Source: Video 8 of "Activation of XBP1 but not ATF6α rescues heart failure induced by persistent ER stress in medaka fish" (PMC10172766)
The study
The authors knock out AXER, which encodes an ATP/ADP exchanger in the endoplasmic reticulum (ER) membrane, in medaka fish. The aim is to burden the fish with ER stress (accumulation of misfolded proteins in the ER) from fertilization, and to study how embryos develop and how unfolded protein response signalling matters.

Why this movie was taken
It belongs to a set of ten recordings of the caudal vein above the yolk, one per day from 5 to 9 days post-fertilization (dpf), in AXER +/+ (Videos 1-5) and AXER −/− (Videos 6-10) medaka. By that order this file is AXER −/− at 7 dpf, about when medaka hatch; no genotype or stage is printed in the frames. Single panel, ordinary transmitted-light colour view through a stereomicroscope, with no fluorescent marker; red blood cells are the natural tracer of flow. The methods give 10 s recordings for caudal vein flow; the file has 30 frames, and the frame interval is not stated. Scale bar 75 µm.

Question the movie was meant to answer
What is blood flow like in this vein in an AXER −/− fish at this stage?

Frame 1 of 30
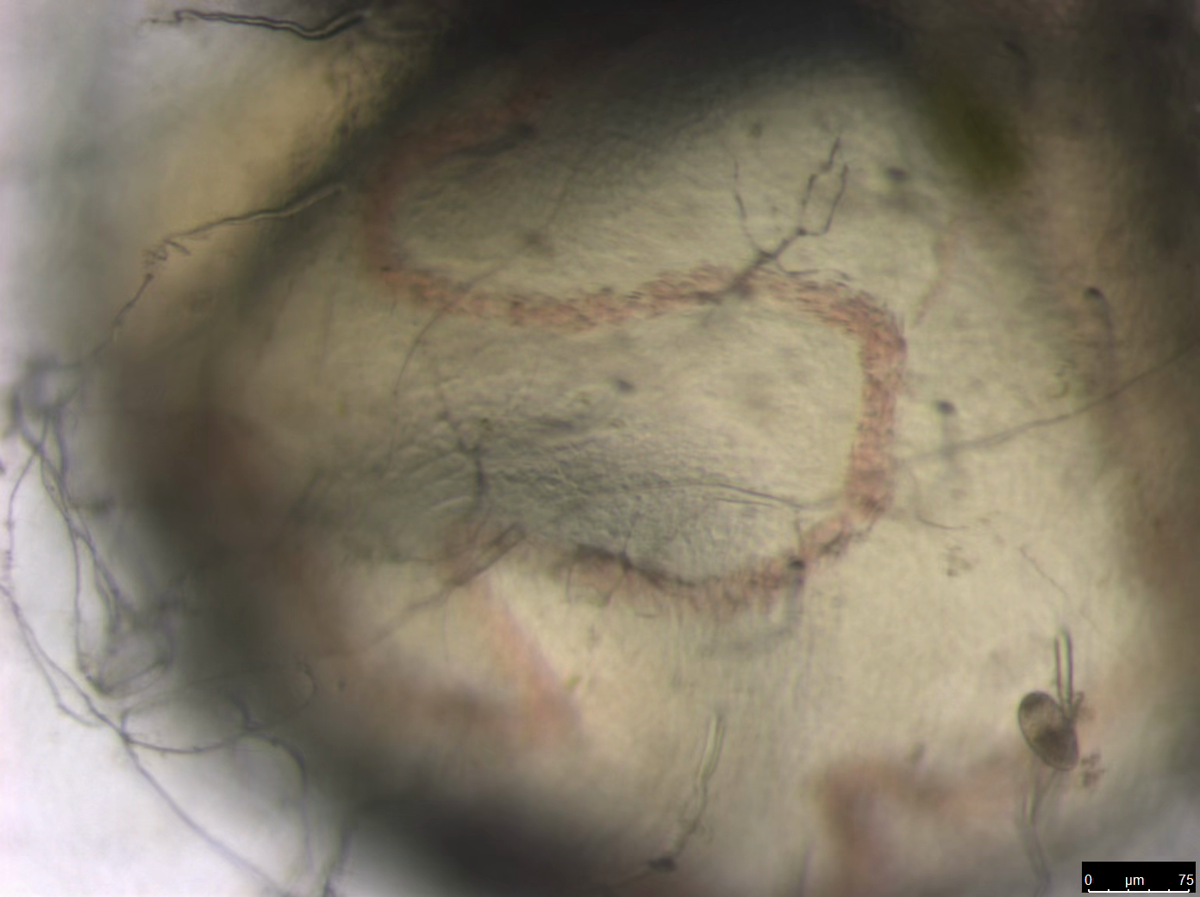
The vein is a thin endothelial tube winding over the yolk. It normally carries blood from the tail and yolk surface back to the heart's inflow, driven by the heartbeat, while the yolk supplies nutrients. Haemoglobin makes the red cells visible without a label, so they trace both the lumen and the flow.

AXER exchanges ADP for ATP across the ER membrane, and ER chaperones such as BiP need that ATP to fold proteins. Its loss should burden secretory cells in particular. Heart, vessel or blood defects could all slow venous return, so the movie tests the circulation as a whole rather than one cell type.

At this moment the vein is open enough to hold a continuous, dense column of red cells through its S-shaped course, roughly 25 µm wide by the scale bar. Along the upper stretch, the cells appear as short streaks aligned with the vessel, which fits flow but could also be elliptical cells lying lengthwise at rest. Dense filling could likewise mean good red cell supply or sluggish, congested blood; one frame cannot separate these. The branching threads around the egg are probably chorion filaments, suggesting that this fish has not hatched.

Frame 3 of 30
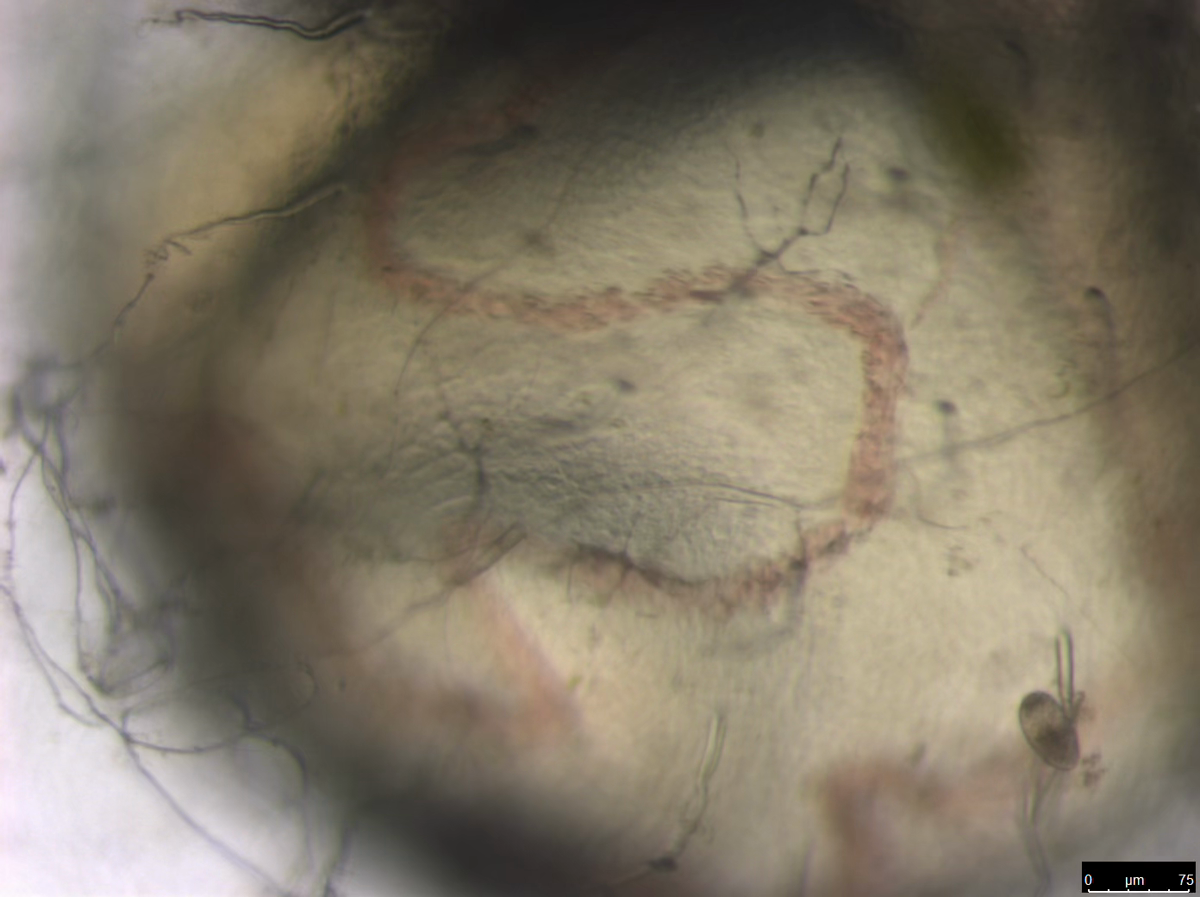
Red cells travel along the vein in one direction: from the stretch beneath a branched dark cell, into the bend and on down the limb beyond it. The same clumps and slanting outlines reappear displaced by about 5–9 µm over two frames, on both sides of the bend. The resting-cell explanation therefore fails.

The branched dark cell beside this stretch is probably a melanophore in the yolk-sac covering, lying on the vein. Its arms move at most a micrometre or so, so it serves as a reference against which the blood advances.

The column stays continuous and similarly wide, so inflow roughly matches outflow. If the 30 frames span the stated 10 s, they are about a third of a second apart and the cells move at roughly 10 µm/s. That interval is close to one beat of a healthy medaka heart near hatching (about 175 beats per minute at 28 °C, PMC7005164), so pulses within a beat would be missed. Movement implies a pressure gradient, presumably from a beating heart.

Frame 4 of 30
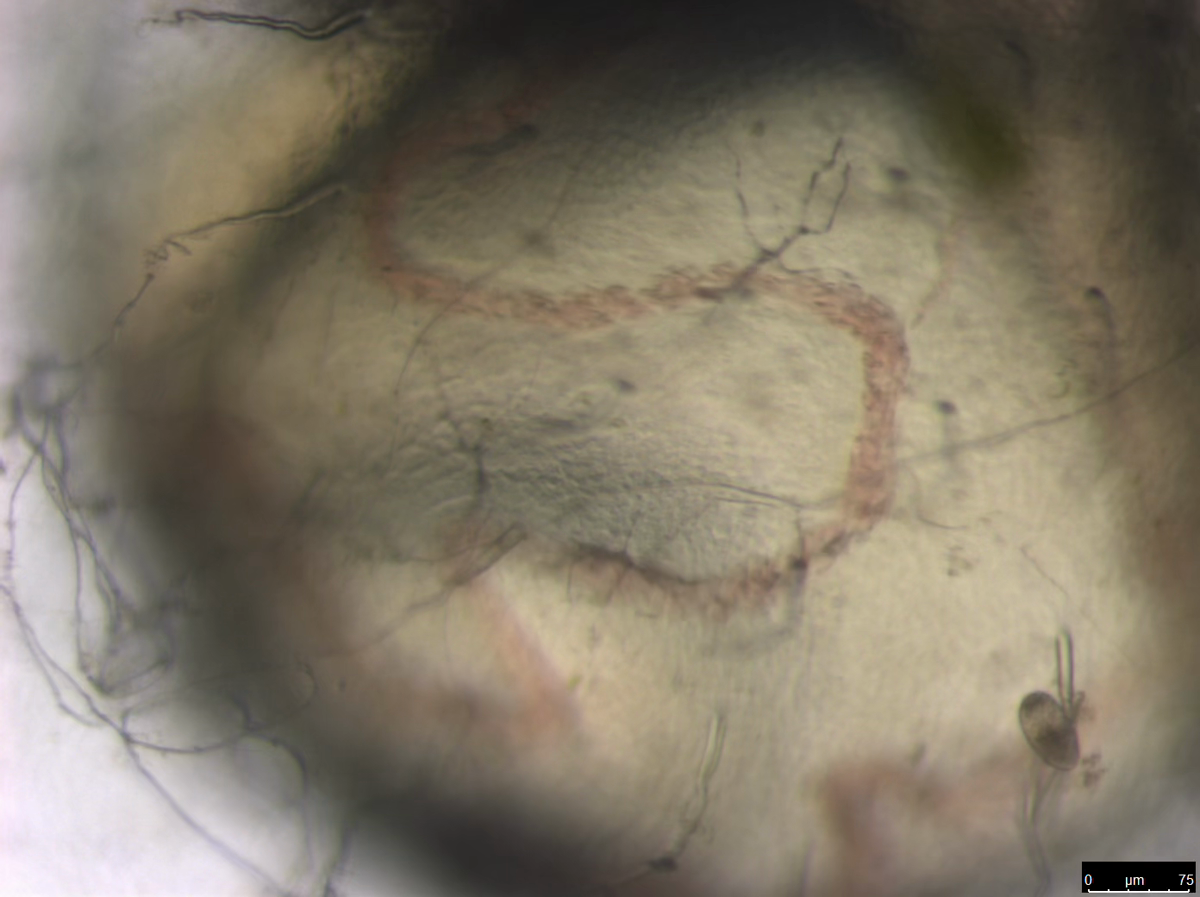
The blood keeps advancing toward and around the bend, a little faster than before. Red cells move about 3–6 µm over this single interval, and their clumps shift together, keeping shape and order, so this is transport and not local jostling. The scalloped edge of the upper stretch is carried along with them: it is the outline of packed cells bulging against plasma, and not a fixed contour of the wall.

The dark streak at the vein beside the branched dark cell mostly stays put. It is probably one of that cell's processes, with passing red cells briefly darkening it, so it says little about flow.

The lumen keeps its width, so the slight speeding comes without visible swelling or collapse. One interval cannot tell whether it is a pulse from the heart, a push from the embryo moving or uneven frame timing.

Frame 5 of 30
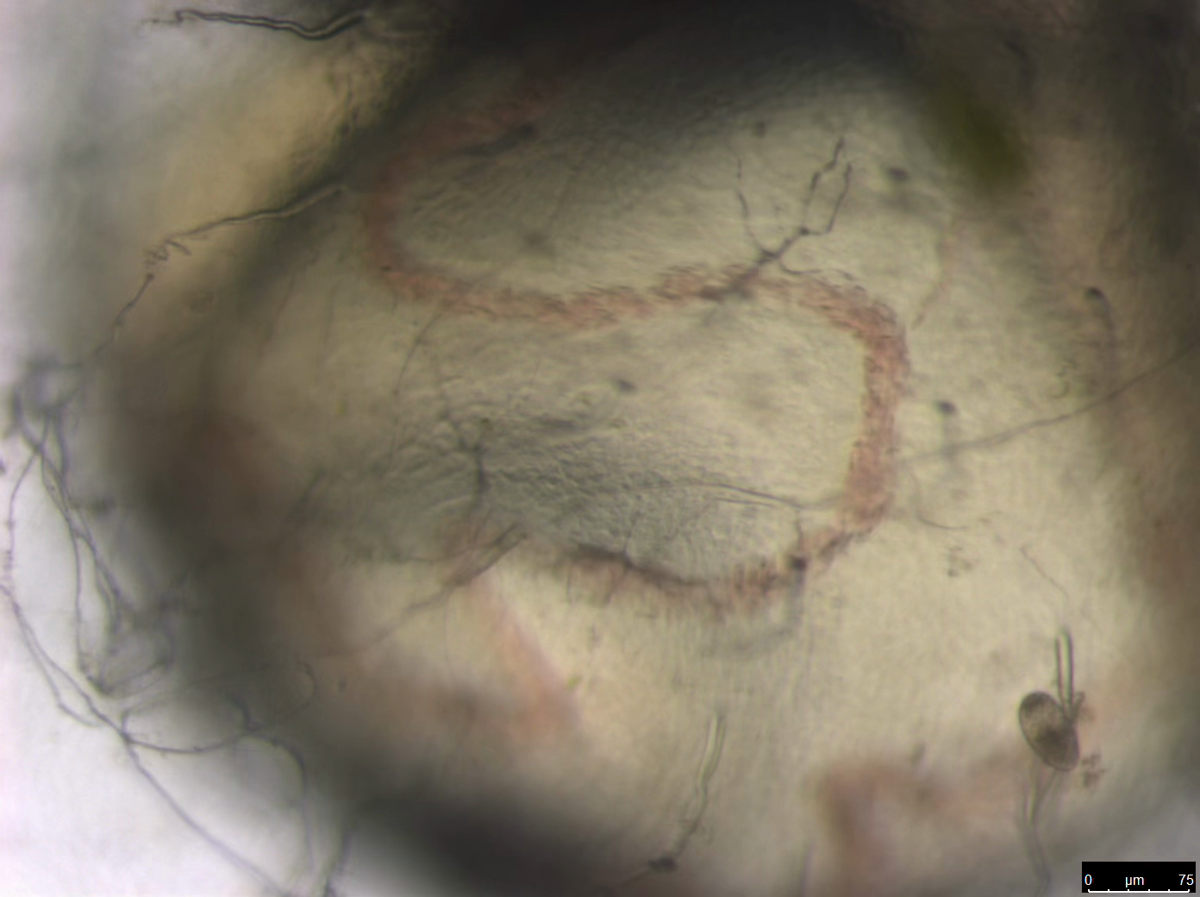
The red cells now make their largest single advance so far, about 4–6 µm toward and around the bend. The clumps and slanting outlines look alike because the column moves as a near-coherent pack and each cell shifts by less than its own length. Similar patterns here mean slow travel and not a halt.

The branched dark cell has also been nudged by about 1.5 µm since frame 1, while marks on the egg's surface have not. The embryo or its yolk sac has therefore moved slightly inside the chorion, which also supports placing this cell in the yolk-sac covering. The blood speeds up on both sides of the bend, so tissue shift alone does not explain it. Probably a twitch or yolk-sac contraction squeezed the venous blood forward, though a stronger heartbeat or a longer gap between frames would look the same.

The vein remains open, full and constant in width.

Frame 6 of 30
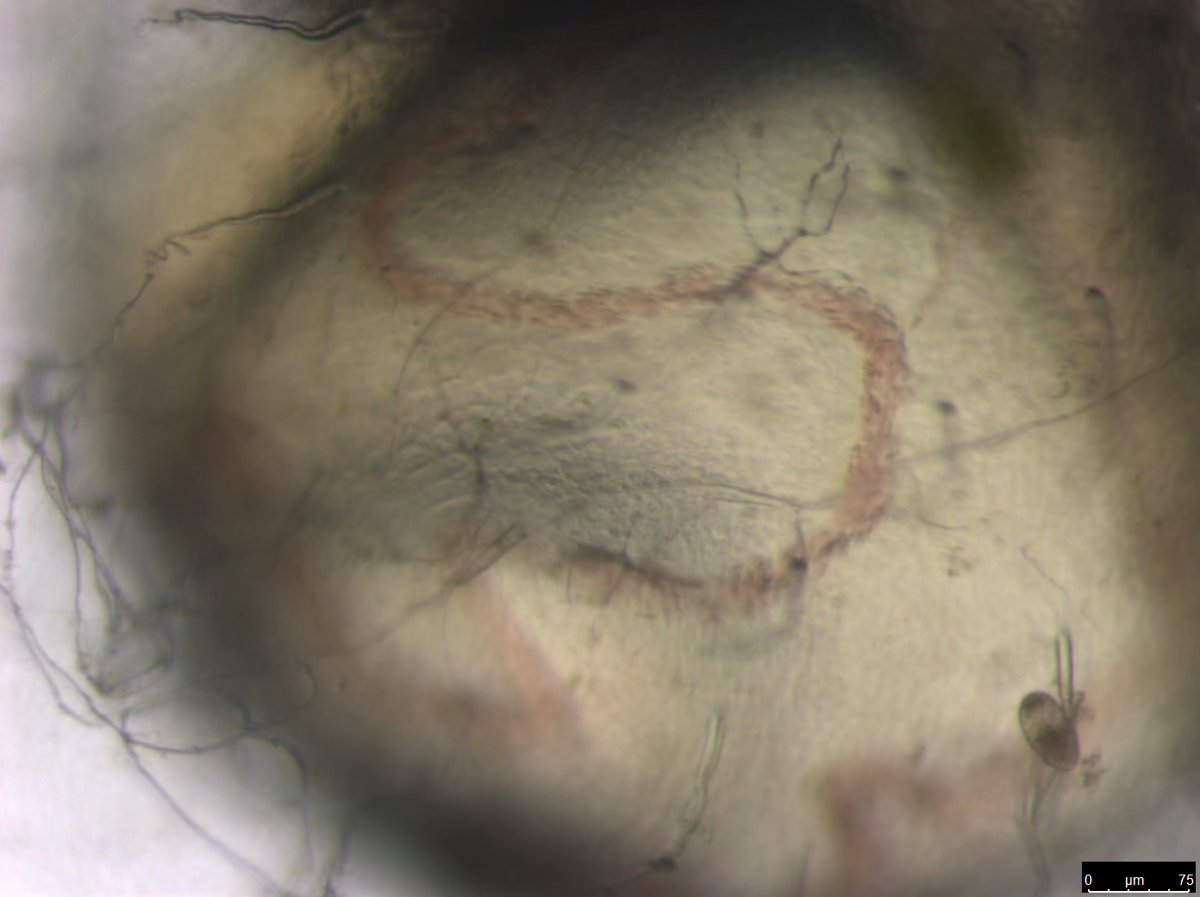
The blood column continues toward the bend and starts to lose the extra speed of the previous interval. Red cells advance about 3–4 µm, and the clump beside the branched dark cell slides a little further beneath its arm. The tissue nudge partly reverses, as that cell moves back toward its earlier place.

The return of both together fits one brief disturbance, such as an embryo movement, acting on top of a steady, slow venous flow. If frames are about a third of a second apart, the faster spell lasted about a second, longer than one normal medaka heartbeat, so a single pulse is a less likely cause. Neither the heart nor the embryo's muscles are in view, and uneven frame timing remains possible.

The vein neither narrows nor empties, so supply keeps pace with drainage.

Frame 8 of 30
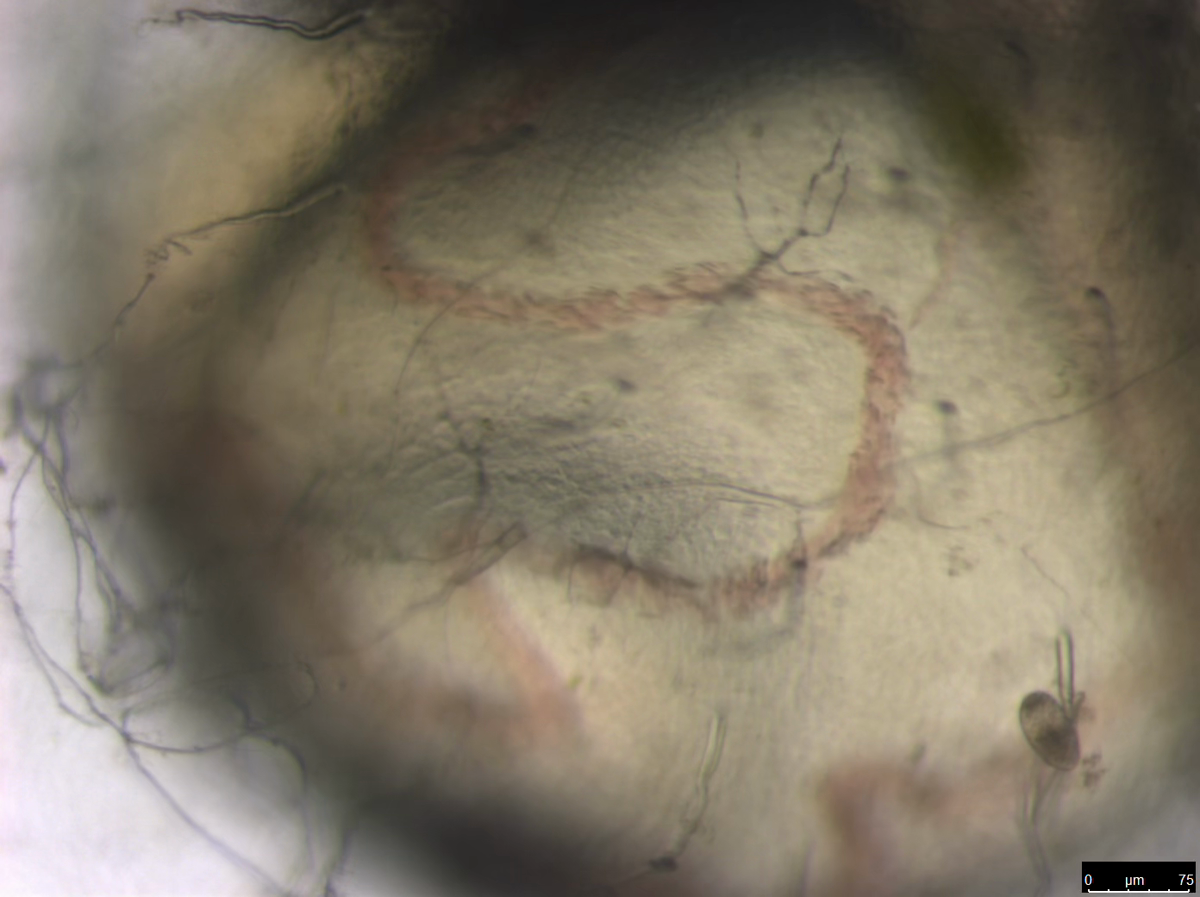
Flow settles to a slow, even pace. The red cells advance about 3 µm in each of these two intervals, in the same direction, upstream and downstream of the bend. None of them rocks back, so this is net transport.

Cells in the middle of the lumen get ahead of those near the wall, roughly 3–3.5 µm against 2 µm per frame in the upper stretch. That gradient is expected when viscous blood is pushed along a tube by pressure, with the wall holding back the outer layers. It also explains why clumps slowly shear into slanting streaks.

The column neither drains nor widens, so the driving pressure seems small but continuous. Weak pumping, resistance downstream or flow diverted through other yolk vessels could each keep it small. Without the heart in view, none can be tied to AXER loss.

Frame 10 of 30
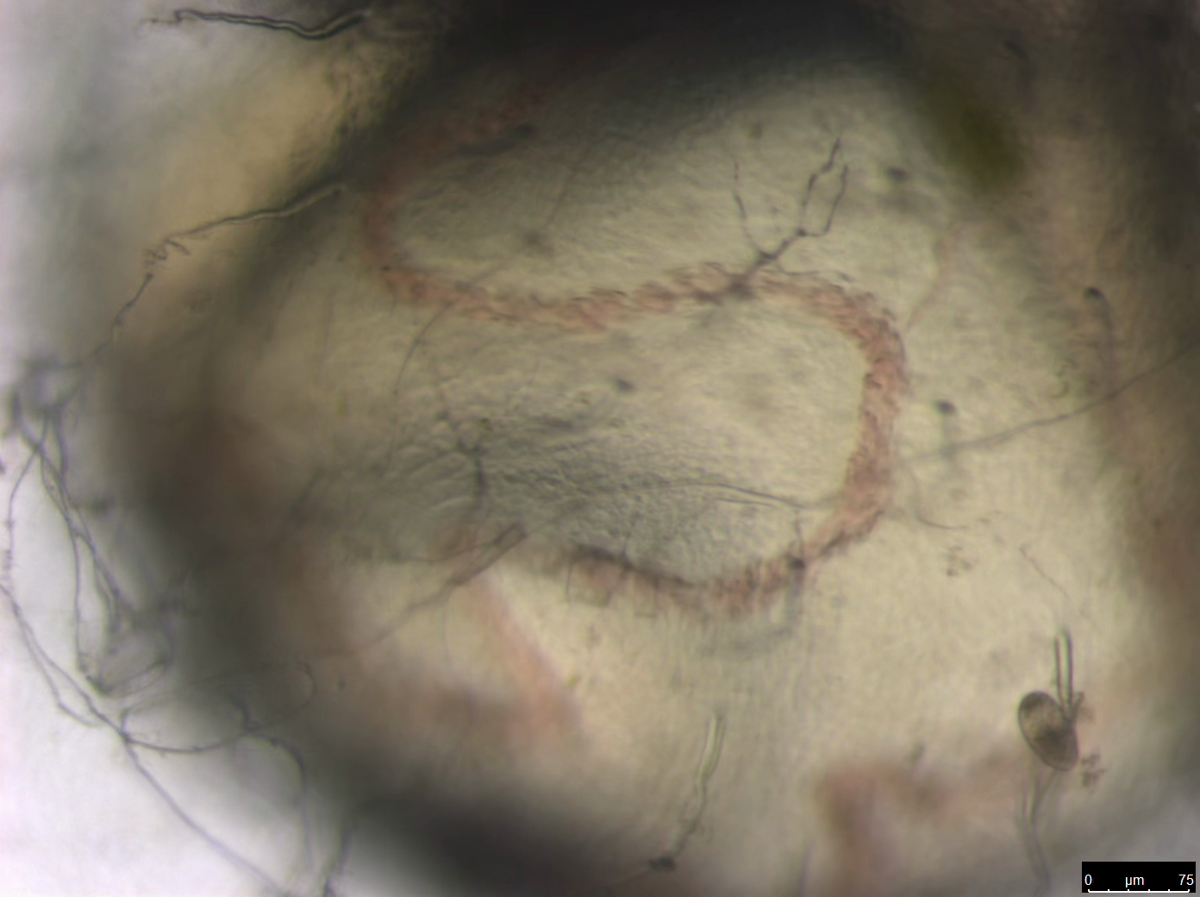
The red cells keep creeping toward and around the bend, about 3 µm per frame, with no pause or reversal. The packed outlines beyond the bend shift along the limb with the rest of the column, so their change is flow and not a focus effect.

A narrower vessel reaches the main vein at the outer side of the bend, and its sparse file of red cells has been inching toward the junction. It behaves as a tributary, which fits a vein collecting blood from the yolk surface and carrying it downstream in the direction the cells move.

The branched dark cell on the vein stays in place while blood passes beneath it. Its tapering arms and dark body fit a melanophore, and in medaka such pigment cells often gather along yolk vessels.

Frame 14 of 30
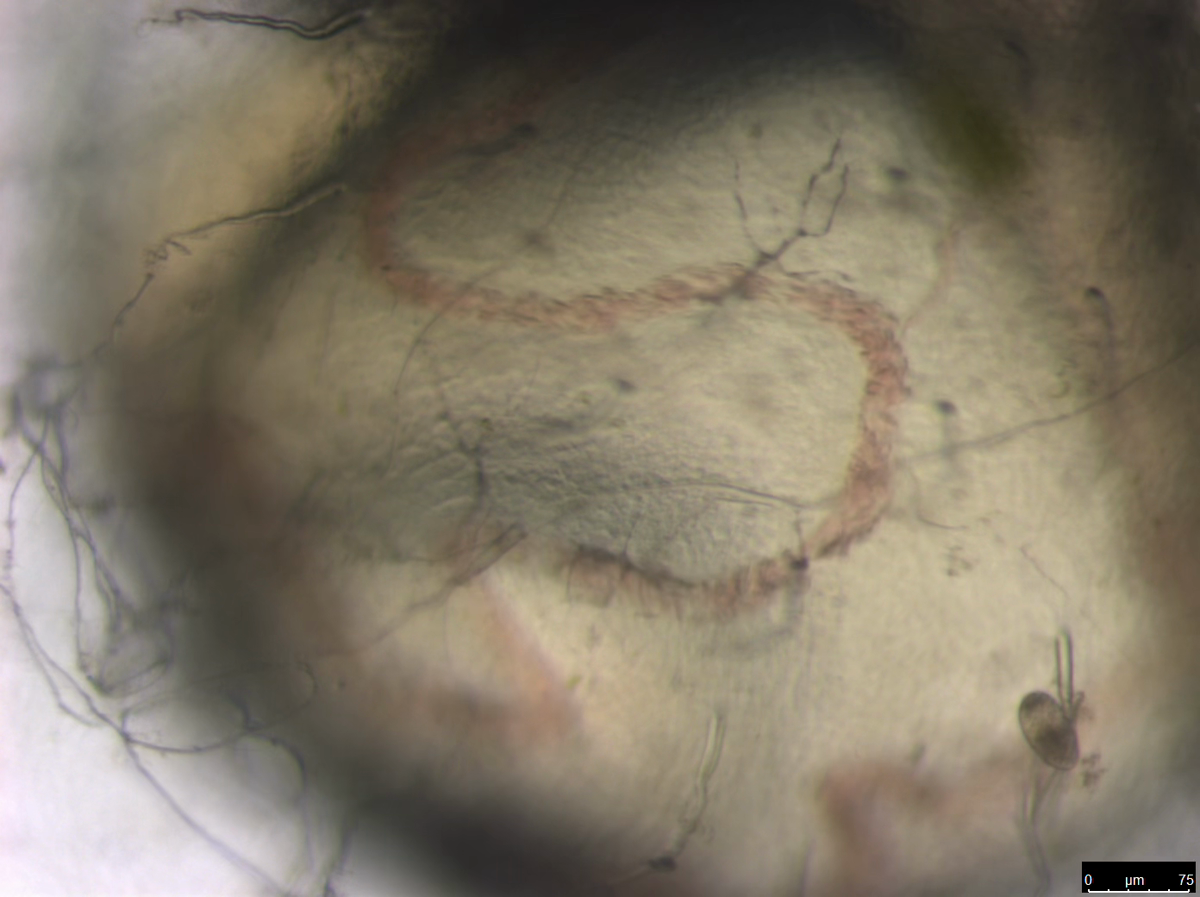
Slow, one-way flow brings new blood into view along the whole vein. The cells move about 12 µm in four frames on the straight stretches and rather less in the bend, where the lumen is probably deeper or turns out of the focal plane. The melanophore's arms stay fixed, so the tissue itself is not shifting.

On the limb beyond the bend, the column now thins to a pale, plasma-rich gap behind a dense pack of cells. Such unevenness is useful, because a gap gives the flow a landmark that can be followed.

The darker patch further along this limb keeps its place although cells pass through it at the local flow speed. It is therefore probably where the vessel turns in depth and cells overlap along the line of sight, and not a parked clump. The lumen stays equally wide, so collapse or loss of red cells is not the problem.

